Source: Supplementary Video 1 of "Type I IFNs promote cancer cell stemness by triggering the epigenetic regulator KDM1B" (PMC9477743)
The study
The authors ask how type I interferons and immunogenic chemotherapy affect cancer cells, and compare parental cancer cells with stem-like subsets, including in their dealings with immune cells.

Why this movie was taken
It is the parental-cell recording in a microfluidic assay; a companion movie uses a stem-like subset. Splenocytes from C57Bl/6J mice (2 × 10^6) and untreated-type parental AT3 mouse breast carcinoma cells (5 × 10^4) share one device. Splenocytes were loaded into the chamber at the bottom right of the channels and cancer cells at the bottom left, both outside the camera view. One image every 2 min; total recording 72 h, but the printed clock runs from 8 h to 34 h here. Single panel. The caption says fluorescence videomicroscopy, but no dye is named for this device. The paper used ImageJ Manual Tracking and TrackMate, so the coloured spots and lines may be tracking overlays; their colour code is not explained. No scale bar.

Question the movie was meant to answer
Do splenocytes move relative to the parental cancer cells, and do the two make contact, when and for how long?

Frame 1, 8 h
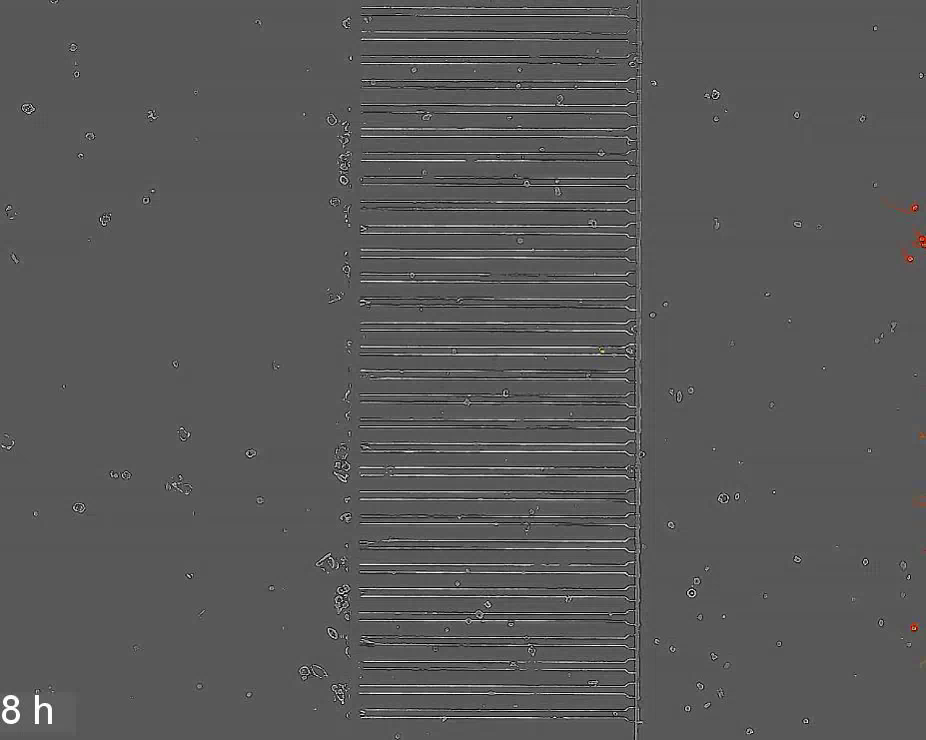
The device sets up a migration choice: AT3 breast carcinoma cells and splenocytes sit in separate chambers joined by narrow channels, so an immune cell must crawl through to reach the tumour side. Splenocytes are mostly B and T lymphocytes, with fewer NK and myeloid cells. In other settings such cells crawl in an amoeboid way and bias their paths along chemokine or danger-signal gradients, which stressed or interferon-exposed cancer cells can release. These parental cells are apparently untreated, so any attraction would have to come from their baseline secretions or from contact after chance encounters.

At 8 h the populations still look largely separate. Larger, irregular cells, probably AT3, gather at the channel mouths on the cancer side, some spread out as if adherent. Small, mostly round cells, probably splenocytes, are scattered thinly across the opposite chamber. Size and side are the only clues to identity. Several small cells already lie within the channel array, but loading flow could have put them there. Apparent tracking marks pick out a few cells at the far edge of the splenocyte side and one inside a channel; their short trails suggest earlier movement, not yet a direction toward the tumour. No splenocyte–cancer cell contact can be confirmed, so this serves as the baseline.

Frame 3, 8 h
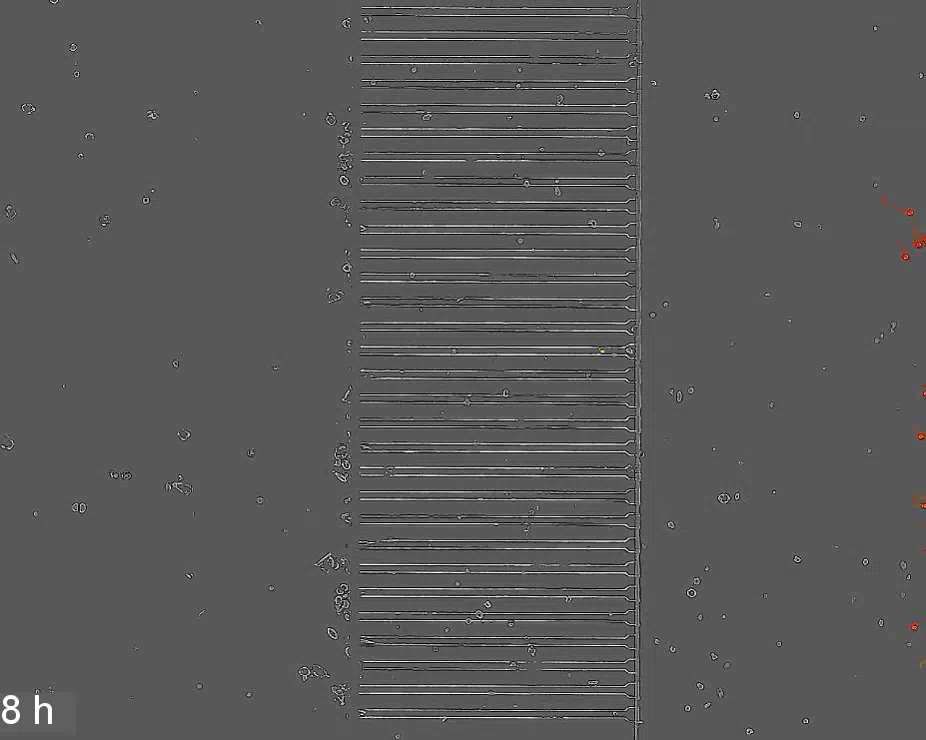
A few probable splenocytes are crawling under their own power, while most of the population stays put. At the outer edge of the splenocyte chamber, the marked cells shift by about a cell width or less, mostly inward, and others emerge from beyond the field. Unmarked neighbours hold their positions, which argues against bulk flow or stage drift and fits amoeboid motility driven by actin and myosin in a motile minority. Short steps over less than an hour cannot separate chemotaxis from random wandering, and cells entering at an edge necessarily move inward at first.

The marked cell inside a channel stays essentially still, so its position there does not show active migration. The AT3 cells at the channel mouths remain in place, and no splenocyte meets one. One correction: some trails lie on the side toward which the cell is moving, so they may include path still to come rather than only past movement.

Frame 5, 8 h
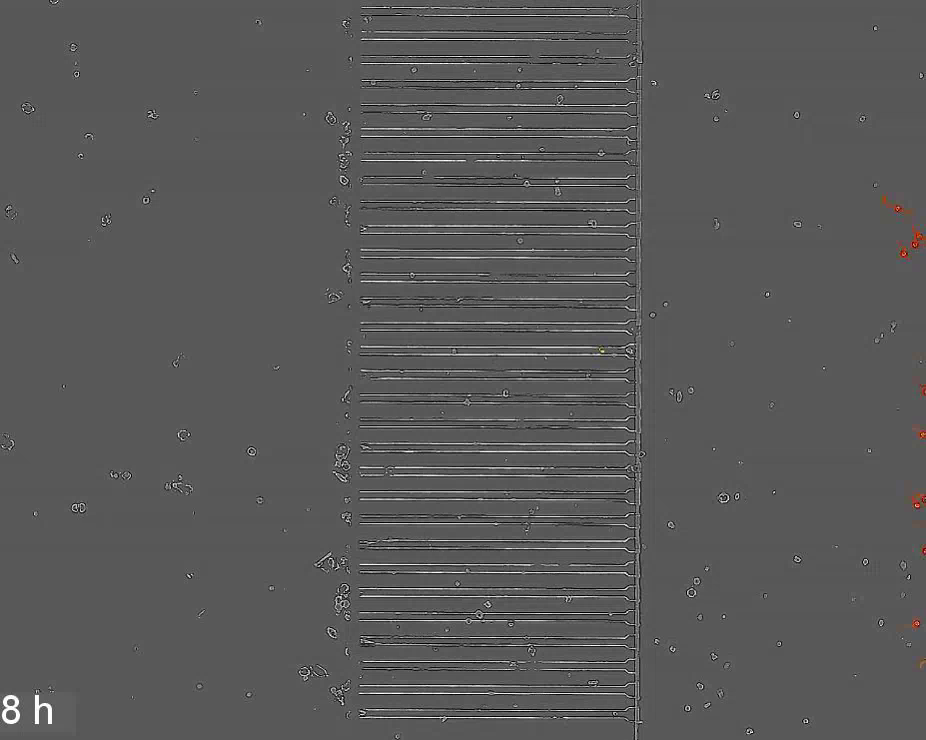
The motile minority of splenocytes keeps crawling, but unevenly, as expected if each cell moves under its own power. At the outer edge of the splenocyte chamber, the leading marked cell advances inward by about two cell widths. Close neighbours move roughly a cell width or less, others barely shift, and at least one more marked cell enters at the edge. Unmarked cells nearby stay put, again arguing against flow. Stop-and-go crawling with varying speed is typical of lymphocytes elsewhere, probably from alternating bouts of actomyosin-driven protrusion and pausing, though the cell type is unknown here.

The leading cell now lies partway along a line that was drawn ahead of it earlier, so the trails do include future path and should not be counted as distance already covered.

The marked cell in the channel has not moved, and the AT3 clusters at the far mouths look unchanged. The motile cells remain most of a chamber away from the channels, with no contact and no evidence yet of attraction to the tumour cells.

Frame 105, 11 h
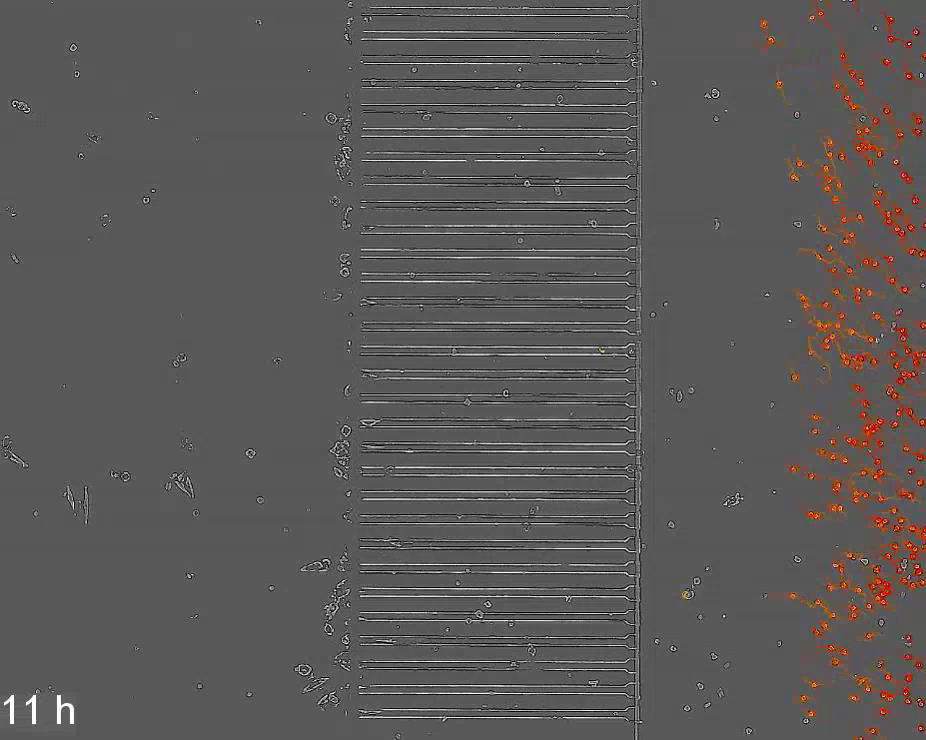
Splenocytes are now spreading as a broad front from their loading chamber, outside the view, toward the channels. Over about three hours a handful of marked cells becomes a couple of hundred, and the front advances steadily to nearly half-way across. Cells with inward trails pass unmarked ones that stay put, which favours active crawling over flow. Calling the motile cells a minority was wrong: the stationary cells seen first were probably left by loading and did not represent the population.

The largely shared heading could reflect an attractant from the tumour side, but cells leaving a crowded reservoir for empty space would also spread inward. The overlay's possible future paths weaken any reading of direction.

Some AT3 cells have elongated into spindles, consistent with adhesion and spreading. One larger stray cell amid the stationary cells has also become irregular; its identity is unclear. The front has not reached the channels, the marked channel cell remains still, and no splenocyte–AT3 contact is evident.

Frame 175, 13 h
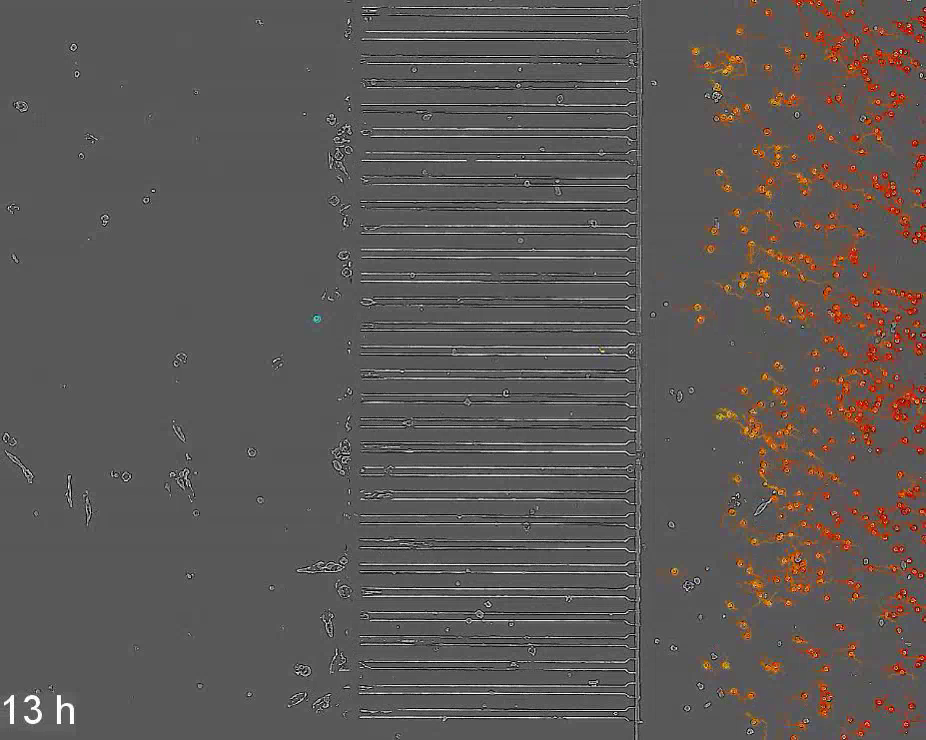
A first splenocyte has probably crossed to the tumour side, well ahead of the main front. It ran ahead of the others to a channel mouth and vanished there; about 4 minutes later a small round cell lay outside the other end of the same channel, where none had been. It then passed an AT3 cluster and moved on along the chamber, so any contact was brief. The passage itself was not caught, and a channel about 35 cell widths long in 4 minutes is faster than lymphocytes usually crawl (T cells in lymph nodes average a little over 10 µm/min, PMC4865483). If it is the same cell, slow fluid flow through an open channel probably carried it, after it had crawled to the mouth by itself.

The broad front keeps about the same pace as before and is now about two-thirds of the way across, on winding paths typical of individual crawling. Outward dispersal from the crowded reservoir still explains this as well as attraction does.

Probable AT3 cells also squeeze from the mouths into their channels, so migration is not one-sided. The large stray cell in the splenocyte chamber now appears as a spindle beside a rounder body. Splenocytes come close to them, but their identity is unclear, so this cannot count as tumour contact.

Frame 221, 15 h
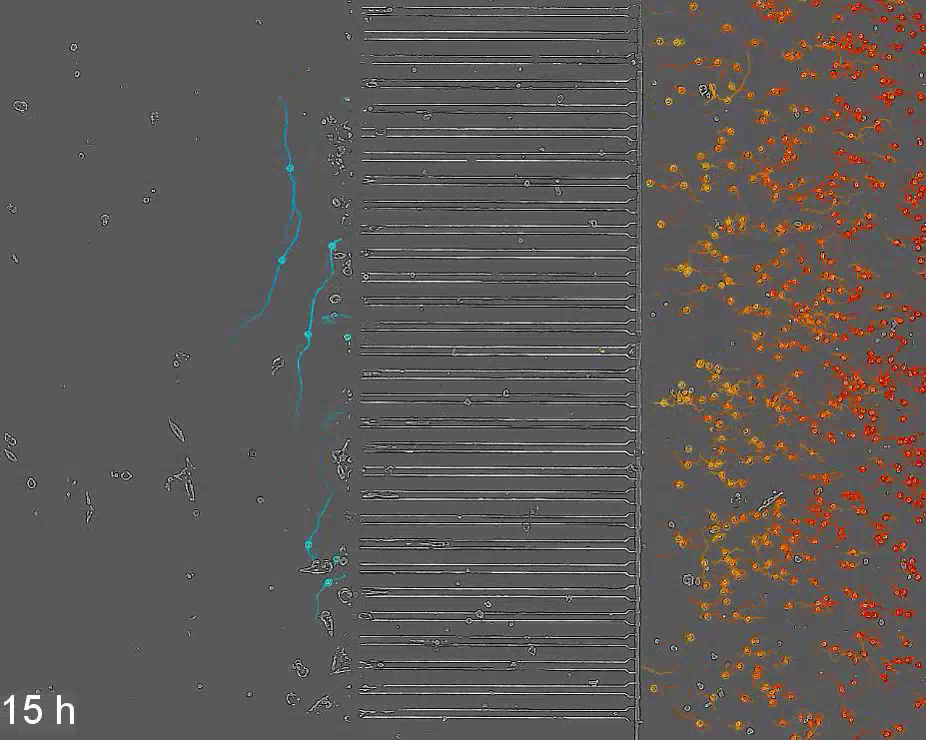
More small cells are arriving in the tumour chamber, most of them at the channel mouths. One enters along the chamber from beyond the field, while at least three others first appear right beside mouths, with AT3 cells for neighbours; mouths are where splenocytes that had come through would emerge. No passage is caught inside a channel yet, so release of loose cells from the AT3 clusters remains possible, but the splenocyte leaders have now come within a few cell widths of the other end of the array.

Once out, the small cells all head toward the lower end of the chamber, parallel to the row of mouths, and cover about five times more ground than the splenocyte front. Adherent AT3 cells hold their positions. A heading shared by well-separated cells fits slow flow along the chamber better than a chemical cue from any one AT3 cluster, although small kinks and a loop in the paths suggest some crawling is added.

One marked body stays for about an hour beside elongated AT3 cells at a mouth. It is the best candidate yet for lasting contact, though it could itself be a tumour cell.

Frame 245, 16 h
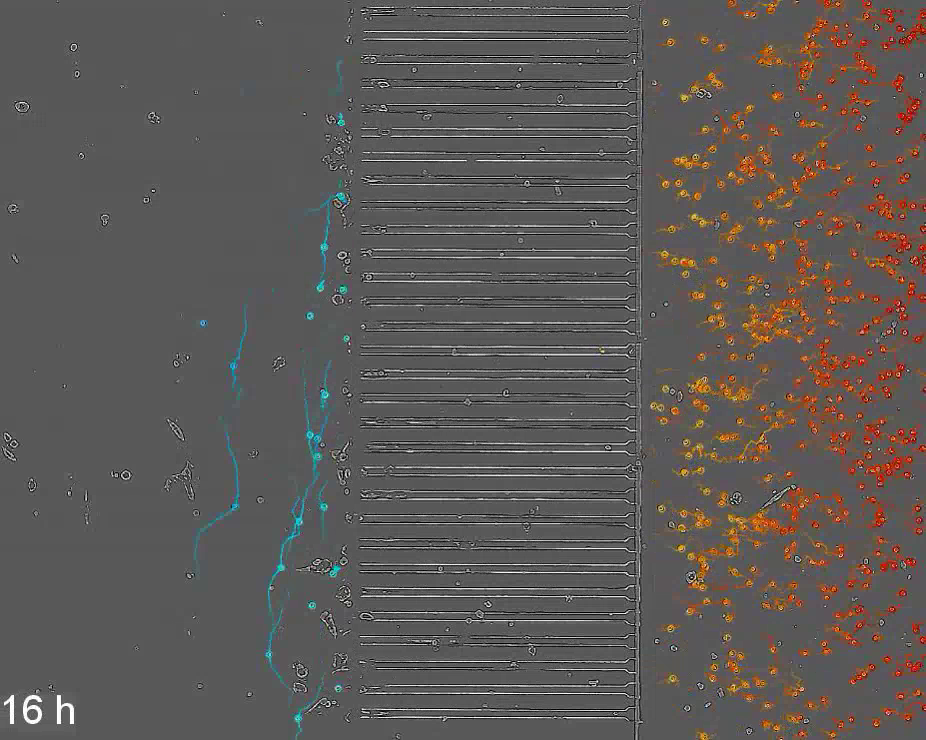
Splenocytes are now seen going into the channels. In the lower half of the array, a small round cell leaves the edge of the splenocyte population, slips through a mouth in the last 10 minutes and moves several cell widths along the channel toward the tumour side. In the next channel another small cell is caught once just inside the splenocyte end and is gone 4 minutes later, about when a new small cell appears by the opposite mouth; that transit is too fast to follow. The tracking marks stop just short of the channel wall, so cells that cross it travel unmarked and the front looks more halted than it is.

The supply to the tumour chamber grows accordingly: marked cells there roughly double, to about twenty, and nearly all new ones start beside mouths rather than at the ends of the field. Once clear of the mouths they drift together toward the lower end at fairly steady speeds, as slow flow would carry them, while spread AT3 cells hold position. A few stay at the mouths, and the one beside elongated AT3 cells remains, so some adhere instead of drifting.

Near the upper end, a small body moves a few cell widths into a channel from the tumour side and then withdraws, so the channels can be probed from that side too.

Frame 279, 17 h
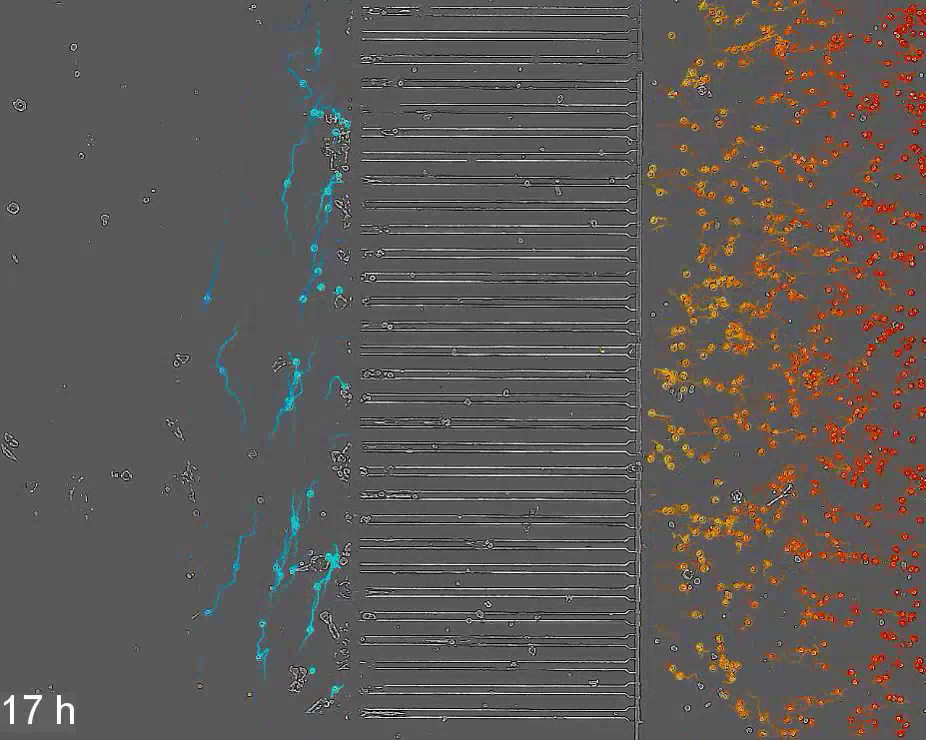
A splenocyte has now been followed through most of a channel to a tumour cell. The one that entered at 16 h moves steadily toward the tumour side, covers about two-thirds of the length in a little over an hour, and slows when it reaches a probable AT3 cell that occupies the far part of that channel. It then remains close in front of the cell. This pace, under half a cell width per minute, lies within what lymphocytes crawl, though flow slowed by the blocking AT3 cell could also push it. A second small cell enters another channel near the end of the interval. Movement is toward the tumour side in both, so the channels supply at least part of the immune cells there.

In the tumour chamber, small cells collect around AT3 cells as well as drifting past them. Beside the elongated AT3 cells at one mouth in the lower half of the array, a lone marked cell becomes a tight knot of several within about 40 minutes, and others gather at an irregular cluster near the upper mouths. Adhesion to the tumour cells would explain the arrest. Free cells, now more numerous, keep their shared heading toward the lower end.

The marked front holds within a few cell widths of the wall, where leaders repeatedly disappear as others replace them; some of these are probably cells entering mouths.

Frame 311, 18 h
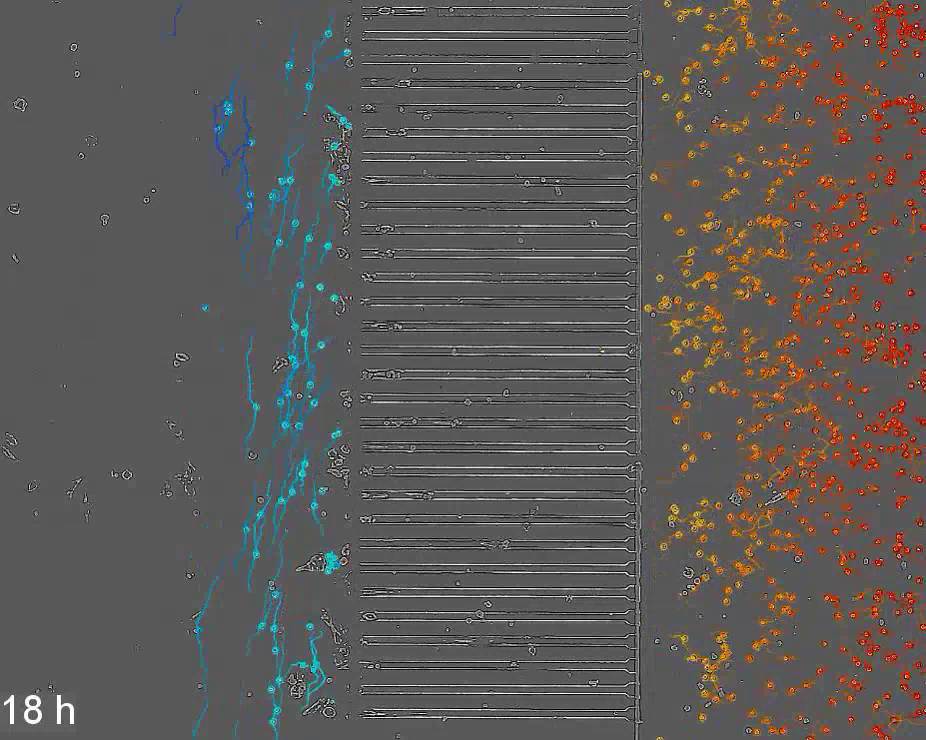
The tumour chamber keeps filling with splenocytes, and channel traffic toward it continues. One round cell is now about halfway along its channel after more than an hour of steady movement. The first traveller stays beside the probable AT3 cell in its channel, shifting back and forth by a few cell widths as a crawling cell would and a passively carried one would not, and a second splenocyte enters behind it. Other cells pass so quickly that they are caught in only one or two views.

Over about an hour the marked cells in the tumour chamber roughly double and form a nearly continuous file past the mouths. Many first appear at mouths and only a few at the upper end of the field, so the channels are the likelier main source. A separate group deeper in the chamber near that upper end could have come through channels outside the view. The heading toward the lower end still fits slow flow along the chamber.

Retention is variable. The knot beside an elongated AT3 cell persists, and that AT3 cell stays spread, with no visible sign of killing. A second knot by the next elongated AT3 cell forms, then disperses within about 20 minutes. One marked cell stays arrested on the open floor with no AT3 neighbour, so these cells can probably stick to the substrate too.

At the wall, splenocytes come and go in a thin, shifting edge. Farther back they gather into a loose aggregate, possibly by homotypic adhesion.

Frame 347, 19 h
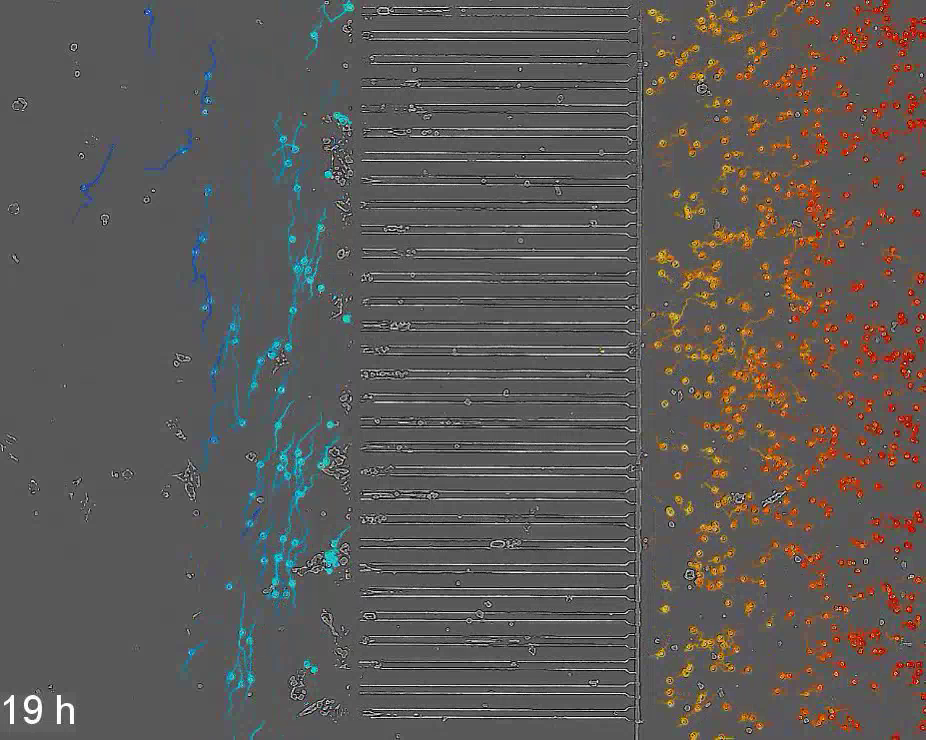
Channel crossing by splenocytes is now easy to see. One covers more than half of its channel in about half an hour and stops against small cells already lying before a probable AT3 cell near the tumour end. Another runs the length of the channel that already held a splenocyte, in about an hour and a half, and joins it at the AT3 cell there. A third, slower one is past half-way, and a fourth has just entered next to it. All travel toward the tumour side. Different speeds in neighbouring channels suggest that how far AT3 cells block a channel, or how each cell crawls, sets the pace.

In the tumour chamber the stream is widening more than growing. New cells come mainly from the mouths, with only a few at the upper end of the field, and more of them travel in lanes deeper in the chamber. The shared heading still fits slow flow, but a few outlying cells take oblique, kinked paths away from the mouths, so some are also crawling.

The knot beside the elongated AT3 cell has held for another hour, and that AT3 cell remains spread. This is durable adhesion without visible killing. Most passing cells do not stop.

One probable AT3 cell inside a channel rounds up and stays rounded for at least half an hour. Division, detachment or stress could each cause this.

The splenocyte edge stays at the wall while cells behind it form denser loose groups, replacing those that leave.

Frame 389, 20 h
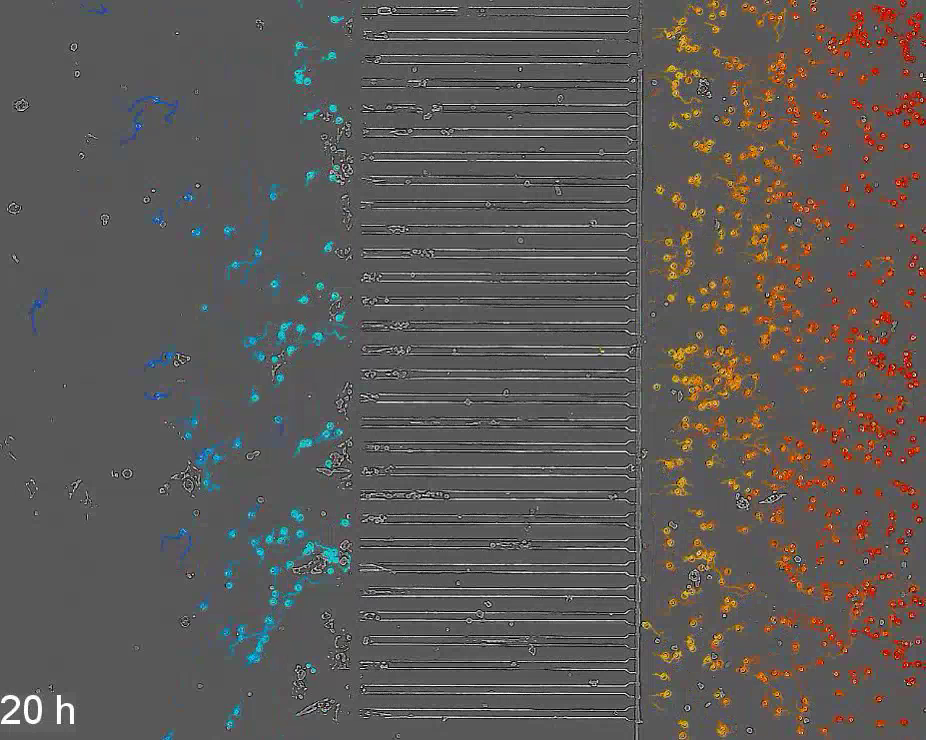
The splenocytes in the tumour chamber are losing their common drift and wander more individually. Over the interval their net movement falls to about a third, and the long parallel trails give way to short, kinked ones with mixed headings, while cells in the splenocyte chamber step about as far as before. So many separate cells slowing together suggests that a weak flow is dying away, perhaps as fluid levels equalise, although loss of a shared guidance cue is possible. The turning paths that remain fit amoeboid crawling.

Inside the channels the same cells behave as active crawlers. One that reached the AT3 cell in its channel at 19 h moves several cell widths away from it and back again within the hour, repeatedly returning to the tumour cell. The slow traveller in the next channels keeps on and is now nearly at the tumour end, and another has passed half-way. Directed travel followed by staying near the target fits attraction or adhesion, but the far end of a blocked channel would also trap a cell.

With less drift, cells linger in the tumour chamber and their number rises slightly. A loose group surrounds the persistent knot at the elongated AT3 cell, and a few cells lie beside AT3 cells deeper in the chamber. The AT3 cells there remain spread, with no visible killing.

The rounded cell in the channel has flattened again, arguing against death; division is possible but unresolved. The splenocyte edge still holds at the wall, and one dense group behind it tightens, then loosens.

